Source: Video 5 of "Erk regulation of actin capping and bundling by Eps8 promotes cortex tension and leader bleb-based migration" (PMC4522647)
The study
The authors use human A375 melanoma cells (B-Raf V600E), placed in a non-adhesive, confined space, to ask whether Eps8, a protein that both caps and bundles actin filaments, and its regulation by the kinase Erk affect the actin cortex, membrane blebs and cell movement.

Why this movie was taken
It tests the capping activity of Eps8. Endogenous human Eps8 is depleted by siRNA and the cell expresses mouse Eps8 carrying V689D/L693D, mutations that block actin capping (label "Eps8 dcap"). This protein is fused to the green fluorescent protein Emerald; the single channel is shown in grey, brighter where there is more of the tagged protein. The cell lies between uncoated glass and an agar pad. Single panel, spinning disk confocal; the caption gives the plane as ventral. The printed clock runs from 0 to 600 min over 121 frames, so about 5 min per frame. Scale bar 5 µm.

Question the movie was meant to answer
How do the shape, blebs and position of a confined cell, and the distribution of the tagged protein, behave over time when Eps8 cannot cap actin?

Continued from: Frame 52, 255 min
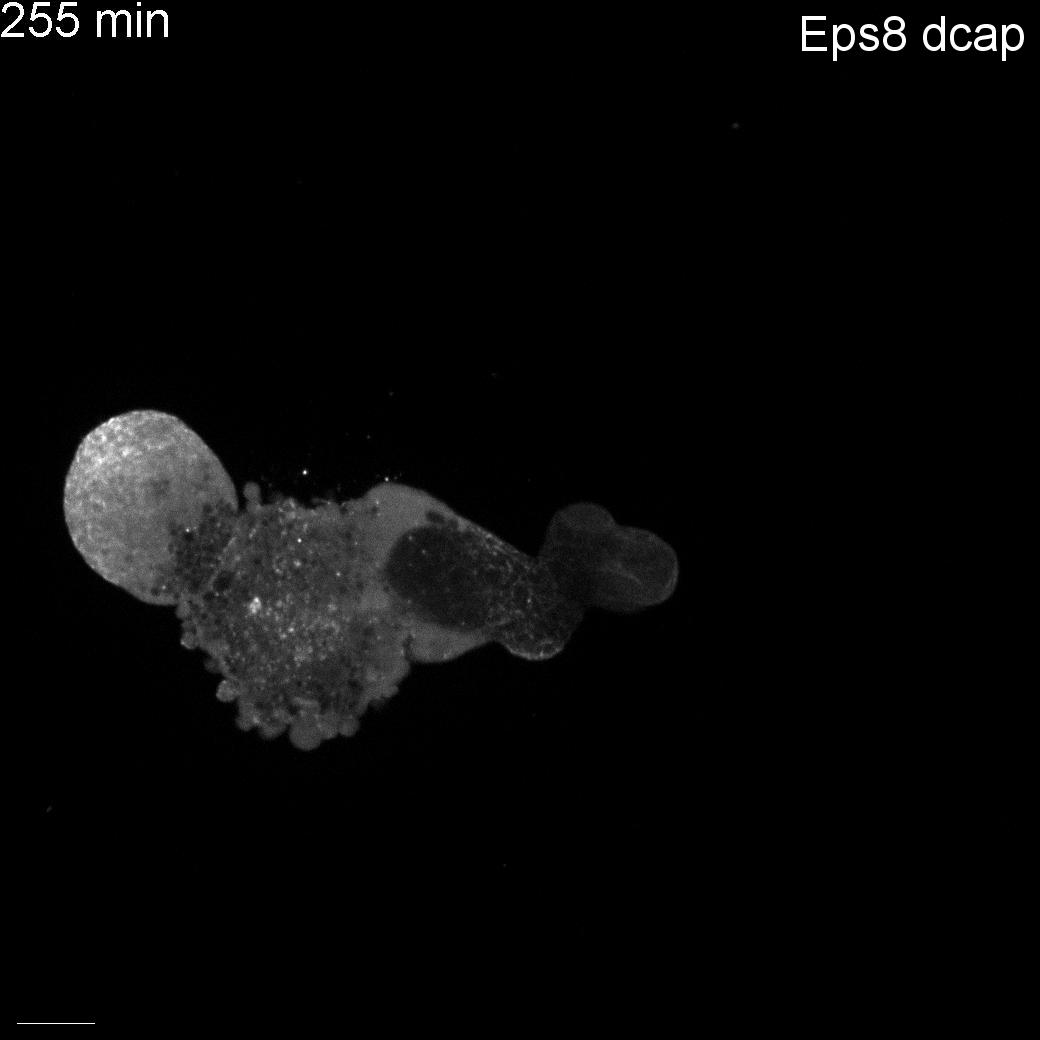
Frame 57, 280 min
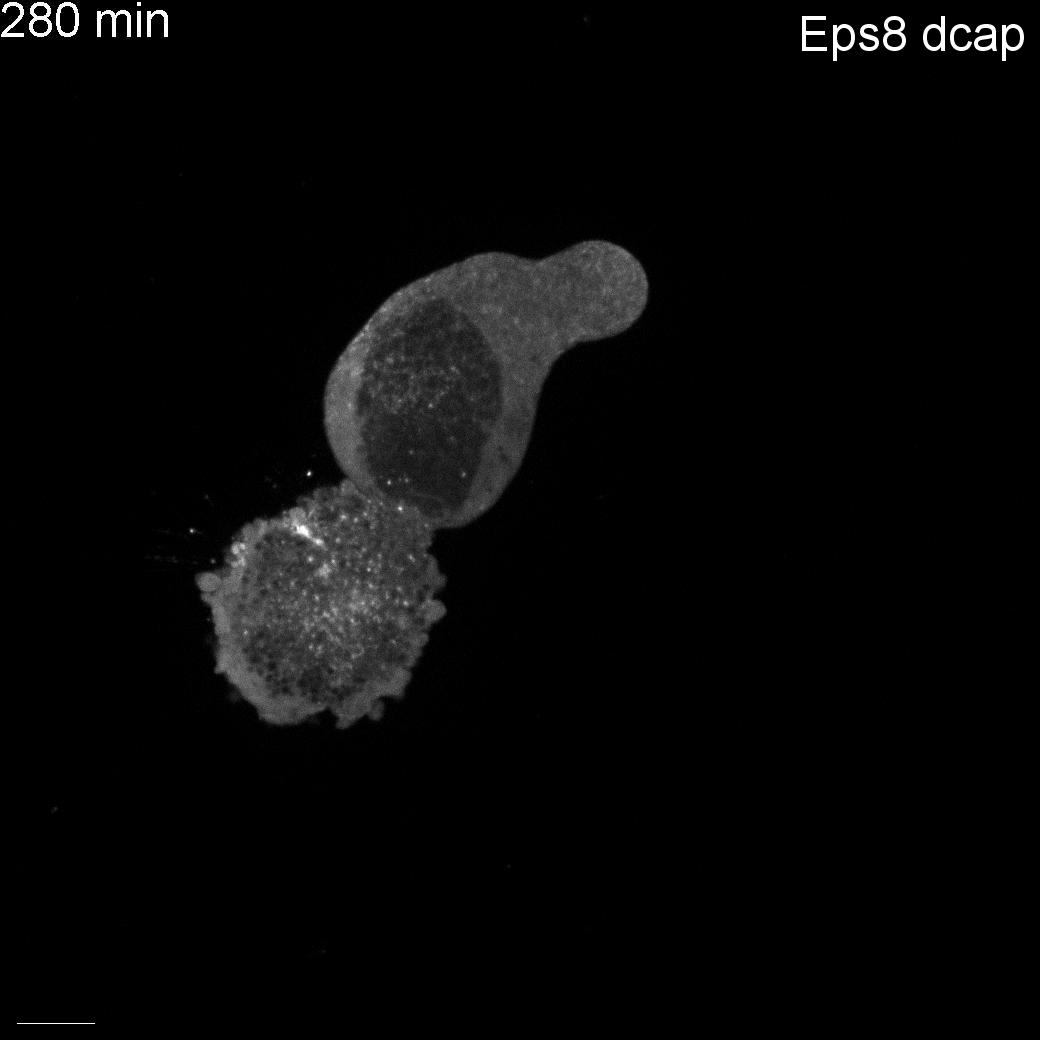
The cell has resolved its two-ended state, withdrawing the persistent bleb and leaving the nucleus-bearing outlet as its only large protrusion. The persistent bleb briefly became a constricted, multi-lobed protrusion at 260 min, then re-rounded with dense Eps8 dcap by 265 min. It was largely diffuse by 270 min, before most of the shrinkage, and gone by 280 min. Much of the rebuilt cortex probably disassembled early, so the last phase did not need a dense mesh. Its cytosol probably passed through the body.

The nucleus cleared the body by 260 min and followed the outlet as it lengthened and swung, ending about 11 µm from its starting position. Through 275 min cytosol was brighter behind the nucleus than ahead; by 280 min brightness had evened out as cytosol bordered both sides of the broader nucleus. This strengthens the plug idea, although thickness may contribute. Filaments over the nucleus thinned to puncta.

The body moved only 1–2 µm, with a bright Eps8 dcap clump near its contracting margin, so repolarization again outpaced migration.

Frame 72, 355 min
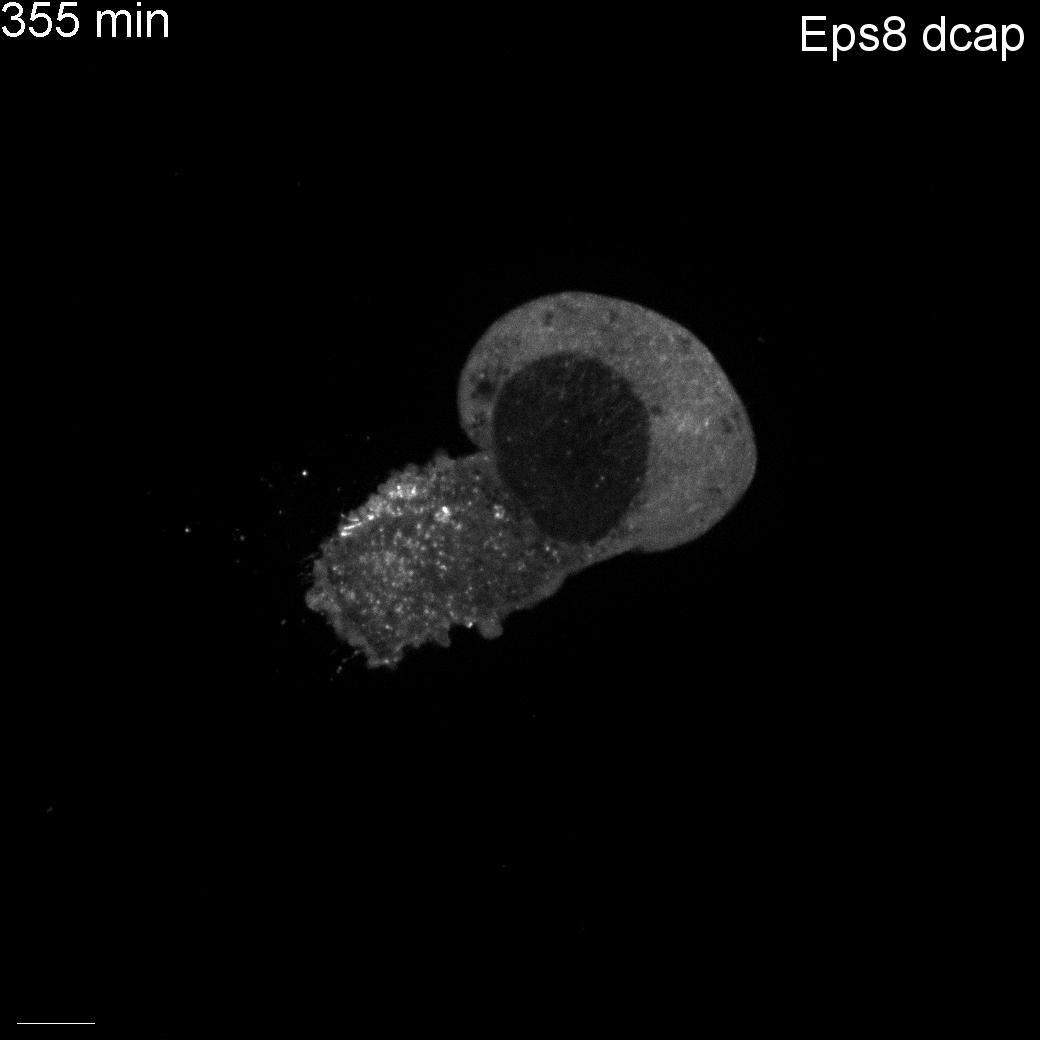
The cell has kept the same nucleus-bearing outlet and now moves with it. The body's rear drew in gradually by about 6.5 µm, while nearby specks stayed put, and the nucleus ended about 9.5 µm farther on. Contraction of the rear probably drove this more sustained displacement, although the outlet's front repeatedly burst out and fell back instead of holding steady.

The outlet rounded by 290 min, ran out to about 28 µm at 295 min with the nucleus pinched into two parts, and re-rounded by 305 min. By 320 min it was a curved protrusion again while a bleb opened at the rear. The nucleus had slipped back and was pinched, probably at the neck. The protrusion beyond was not dim, so nuclear plugging need not deplete it; cytosol may have filled it beforehand. By 325 min the rear bleb was gone, the nucleus had re-entered and the outlet reached about 30 µm, consistent with the rear bleb's cytosol emptying into it. It then swung sideways, shortened and re-rounded by 355 min.

Eps8 dcap filaments filled the protrusion at 320–325 min, probably as rebuilt cortex without capping, then gave way to mostly diffuse signal. A bright streak on the contracting flank at 340 min has partly dispersed into clumps.

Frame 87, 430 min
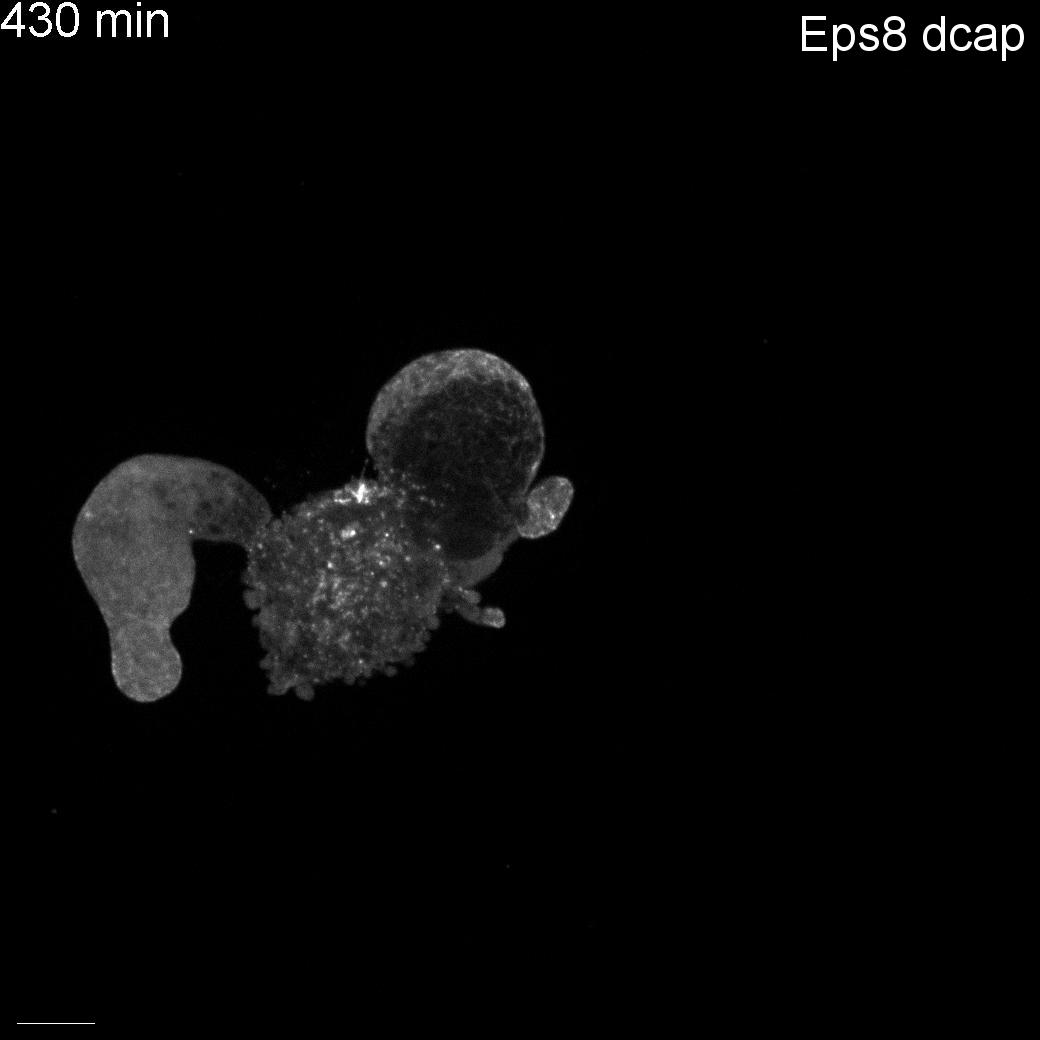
The cell has reversed polarity and for a time lost its nucleus-bearing outlet, so its sustained displacement partly undid itself. By 370 min cytosol was escaping at the former rear, where a narrow-necked bleb opened as cytosol around the nucleus diminished. By 380 min the old outlet was reduced to a thin rim, with the nucleus about 5 µm back against the body margin. At 385 min only small, Eps8 dcap-rich remnants edged that margin, while a new narrow outlet opened beside the nucleus. By 390 min the nucleus was squeezed into the new outlet's neck, and it has stayed on that side, ending about 7 µm back overall.

Nested Eps8 dcap arcs crossed the rear outlet at 380 min, again suggesting repeated expansion past older cortex. It was a broad bleb by 390 min, lengthened at 400 min, rounded by 405 min with organelles in its base, and is now long and curved. The body shifted about 5 µm toward its former rear while stationary specks stayed put, so competing pulls cost net migration.

At 405 min a bright Eps8 dcap line edged the body beside a cleft at the rear bleb's base, probably retained cortex. Now the rear outlet is mostly diffuse, while the shrunken nuclear bleb carries a dense mesh and rim. Small side blebs there suggest its pressure is still finding weak points.

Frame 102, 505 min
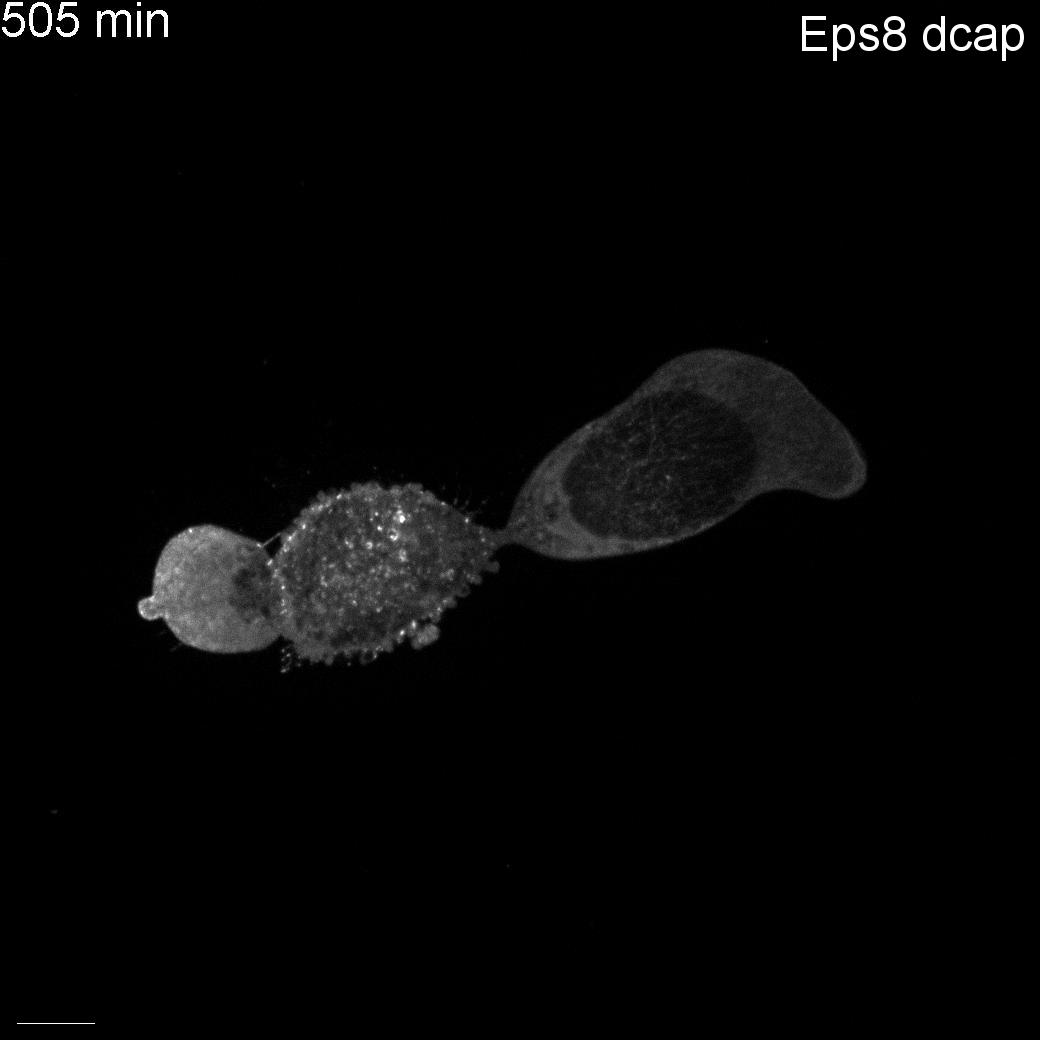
The cell has stayed two-ended, but the balance has shifted back to its nucleus-bearing outlet. That bleb grew from about 11 to 17 µm long by 440 min and is now about 23 µm, while the nucleus moved roughly 12.5 µm, partly by swinging about the neck. The body shifted only about 2 µm, though since 490 min it has tapered toward a neck now about 1 µm wide, probably under tension.

The opposite outlet straightened, reached the field edge by 450 min, hooked back by 470 min and rounded up by 480 min. It did not shrink steadily: it stretched to about 16 µm at 485 min and about 14 µm at 500 min before rounding up each time, and is now about 8 µm across. Its lost cytosol probably passed through the body. Eps8 dcap brightly edged the body at this bleb's base at 470–480 min, probably retained cortex, then faded.

The nuclear bleb's mesh at 430 min preceded re-expansion, so enrichment does not reliably predict withdrawal. Dim lobes and arcs ahead of the nucleus at 455–470 min again suggest stepwise expansion; cytosol there remains dimmer than behind, consistent with restricted exchange, or thinness. Fine Eps8 dcap filaments now cross the nuclear area.

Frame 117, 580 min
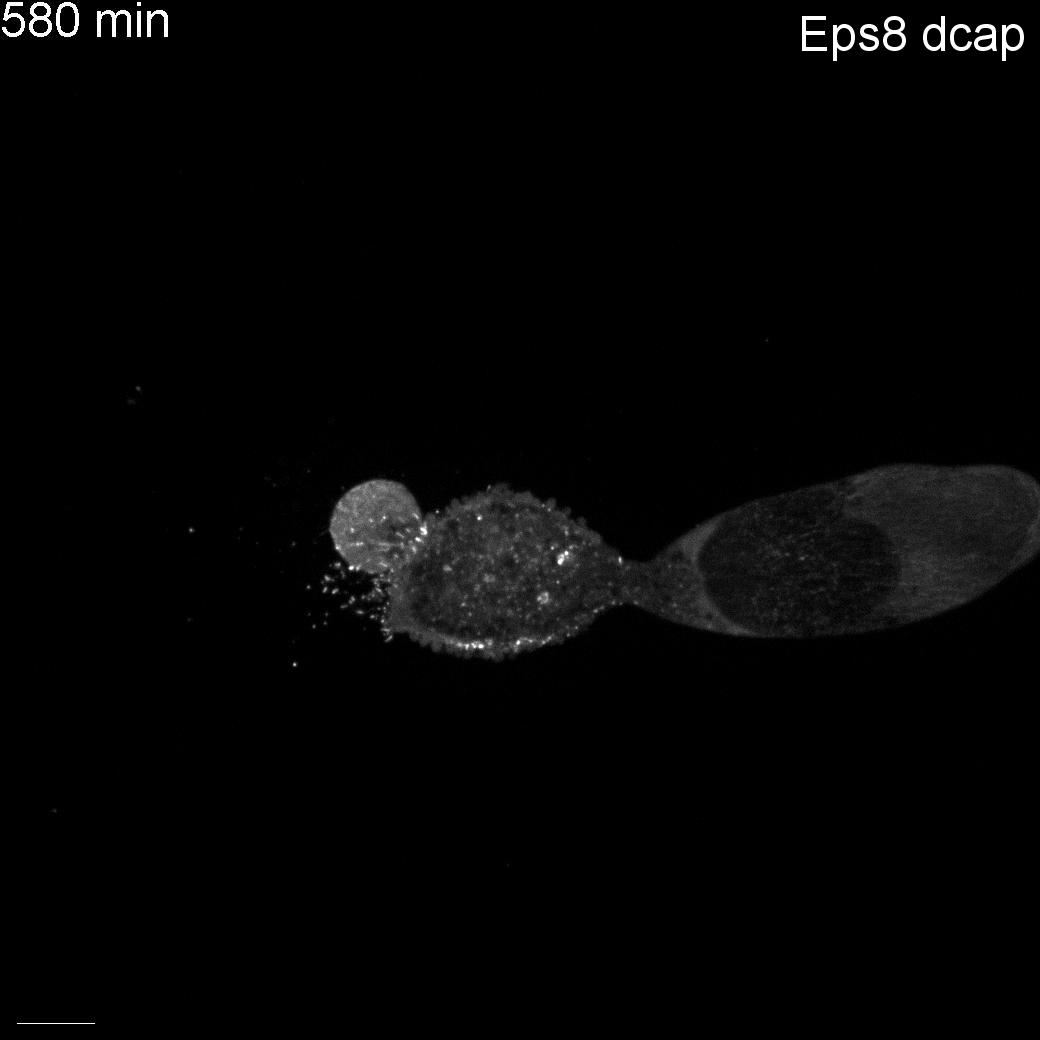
The cell has moved its body with the nucleus-bearing outlet, its clearest directed displacement so far. This outlet first rounded by 520 min, its nucleus slipping back about 5 µm, then re-extended. Between 520 and 540 min the nucleus advanced about 12 µm and the body's rear withdrew about 4 µm, past stationary specks. After that the body crept only about 2 µm more, and the outlet's front fell back about 4 µm before bursting out to the field edge. Rear contraction probably pushes cytosol forward, although the front still fluctuates.

The opposite bleb was towed along but kept blebbing. It stretched into a lobed chain about 15 µm long at 525 min and pinched into two lobes at 540 min, each time with a dimmer tip suggesting renewed expansion, then re-rounded and is now about 6 µm across, down from 8.

Eps8 dcap streaks aligned with the motion crossed this bleb's base at 530 min; puncta now litter the vacated rear, probably retraction fibres or shed membrane. A bright line persists along one flank, probably contractile cortex. Cytosol ahead of the nucleus is no longer dimmer, consistent with exchange or a thicker bleb.

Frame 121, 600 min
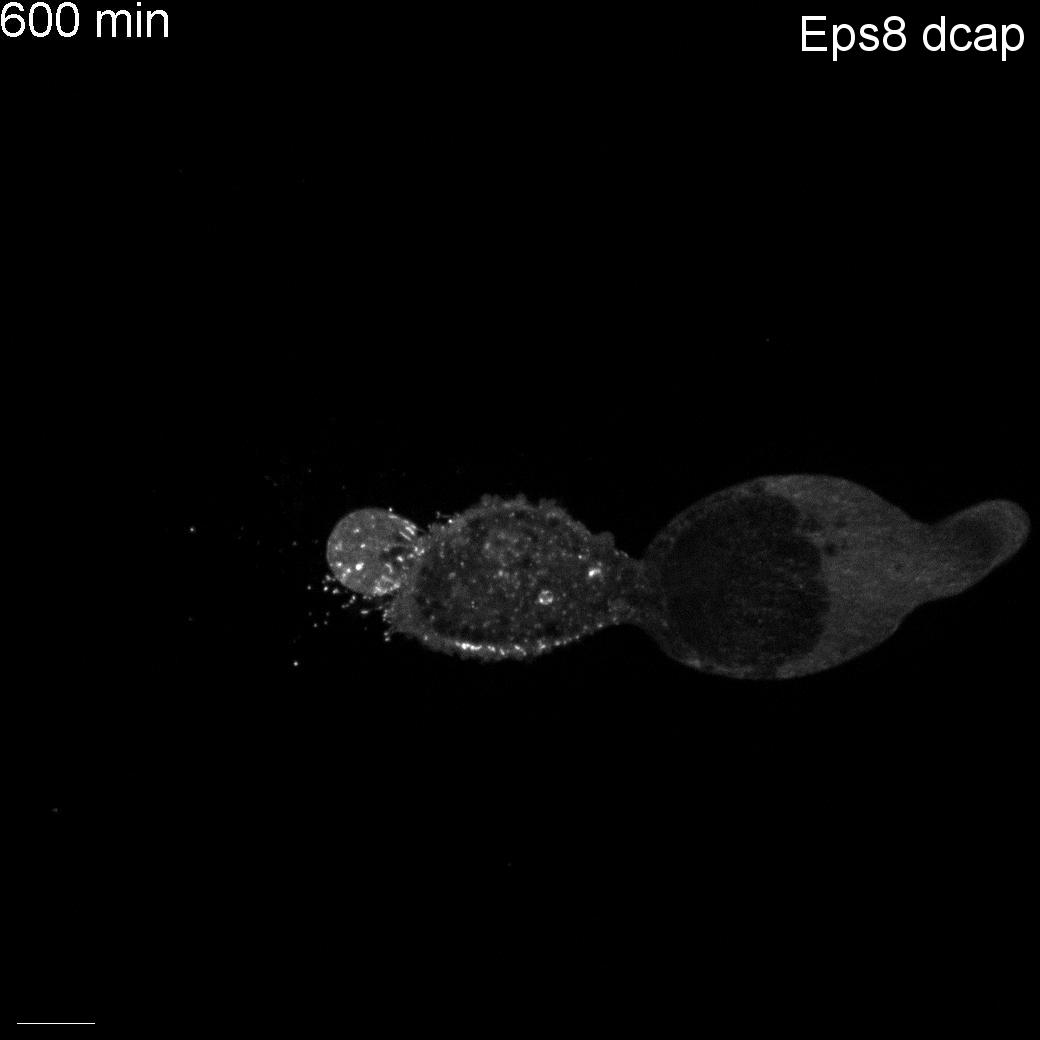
The cell's forward drive has stalled, and its large outlet has pulled back and then burst out again at the tip. The outlet's front fell back at least 6 µm by 595 min as it broadened from 11 to 13 µm. The nucleus slipped back about 3.5 µm, mostly by 590 min, to a neck that has shortened and widened. The body stayed put, so the outlet mainly redistributed cytosol internally. By 600 min a narrow lobe about 6 µm long had emerged. Eps8 dcap showed no dense front mesh, so withdrawal can occur without visible enrichment; the lobe probably marks a local weak point under pressure.

The rear bleb stretched onto a stalk, re-rounded, pinched into two lobes and re-rounded again, as puncta collected on it, so outflow and constriction still alternate there.

Without capping, this cell kept blebbing, retracting and rebuilding Eps8-rich cortex for 10 h, yet never held a stable leading edge. Whether lost capping causes that instability requires controls.

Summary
Contractile cortex probably pressurizes this confined cell's cytosol, which escapes wherever the cortex fails. Outlets appear to share one fluid pool: as one shrinks, another often grows. At 0–5 min blebbing switched flanks, and by 25 min one protrusion dominated. Large outlets then came and went: a protrusion at least 22 µm long at 50 min, a 28 µm outlet at 90 min, and a nucleus-bearing bleb that broke down at 115 min, re-formed and was lost by 135 min, leaving many blebs around the body. The cell was two-ended at 255 min. A second nucleus-bearing outlet was the only large one at 280 min, but collapsed by 380 min as the rear blebbed. The nucleus entered a new outlet by 390 min and stayed in it to the end, opposed by another bleb. Body displacement was clearest at 280–355 and 520–540 min, although the first was partly undone. The nucleus ended about 24 µm from its start, while its outlet's front still fluctuated.

Eps8 dcap was largely diffuse, with transient meshes, rims and arcs in blebs, probably cortex, and clumps where blebs collapsed.

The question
This movie answers the question partly. With non-capping Eps8, the cell still made large blebs, retracted them and moved, but outlets competed and none kept a steady front (0, 50, 135, 280, 380 and 600 min). Eps8 dcap can concentrate where cortex probably reassembles (50 and 115–135 min), so that localization does not require capping. In vitro these mutations nearly abolish barbed-end capping but leave bundling intact (PMC2879411), so bundling may suffice for such meshes. Enrichment often accompanied withdrawal but did not predict it: dense meshes preceded renewed extension at 115, 225 and 430 min, and withdrawal before 600 min lacked a dense mesh, although the signal had roughly halved by then.

The study's other movies give a loose comparison. A cell with normal Eps8 also switched blebs at first, but then kept one leader bleb from 75 to at least 205 min while moving out of the field; a cell with bundling-defective Eps8 made only small blebs in its 10 min movie. Single cells with different labels and imaging times cannot attribute the instability here to lost capping. That needs many cells, an actin marker, tension measurements, knockdown levels, and wild-type rescue and depletion-only controls.

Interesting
1. Nuclear entry may stabilize polarity. Outlets switched often before 240 min, whereas nucleus-bearing ones lasted from about 255 to 375 and from 390 min to the end. Confidence is low: an earlier one broke down at 115 and 135 min, another collapsed at 380 min, and persistence may itself draw the nucleus in. Compare outlet lifetimes across many cells, and in enucleated or lamin A-depleted cells.

2. The nucleus may restrict cytosolic flow. Blebs ahead of it were dim at 90, 255 and 455–470 min, then evened out, once as cytosol bordered both sides (280 min). Confidence is moderate, because thin blebs would also look dim and 320 min was an exception. Photoactivate a cytosolic marker on one side, with a volume dye to measure thickness.

3. Blebs may expand in steps, leaving cortex behind. Nested Eps8 dcap arcs with lobes beyond appeared at 25 and 380 min. Confidence is moderate, since folds could mimic arcs. Image membrane, actin and myosin every second, and weaken tip cortex locally by laser.

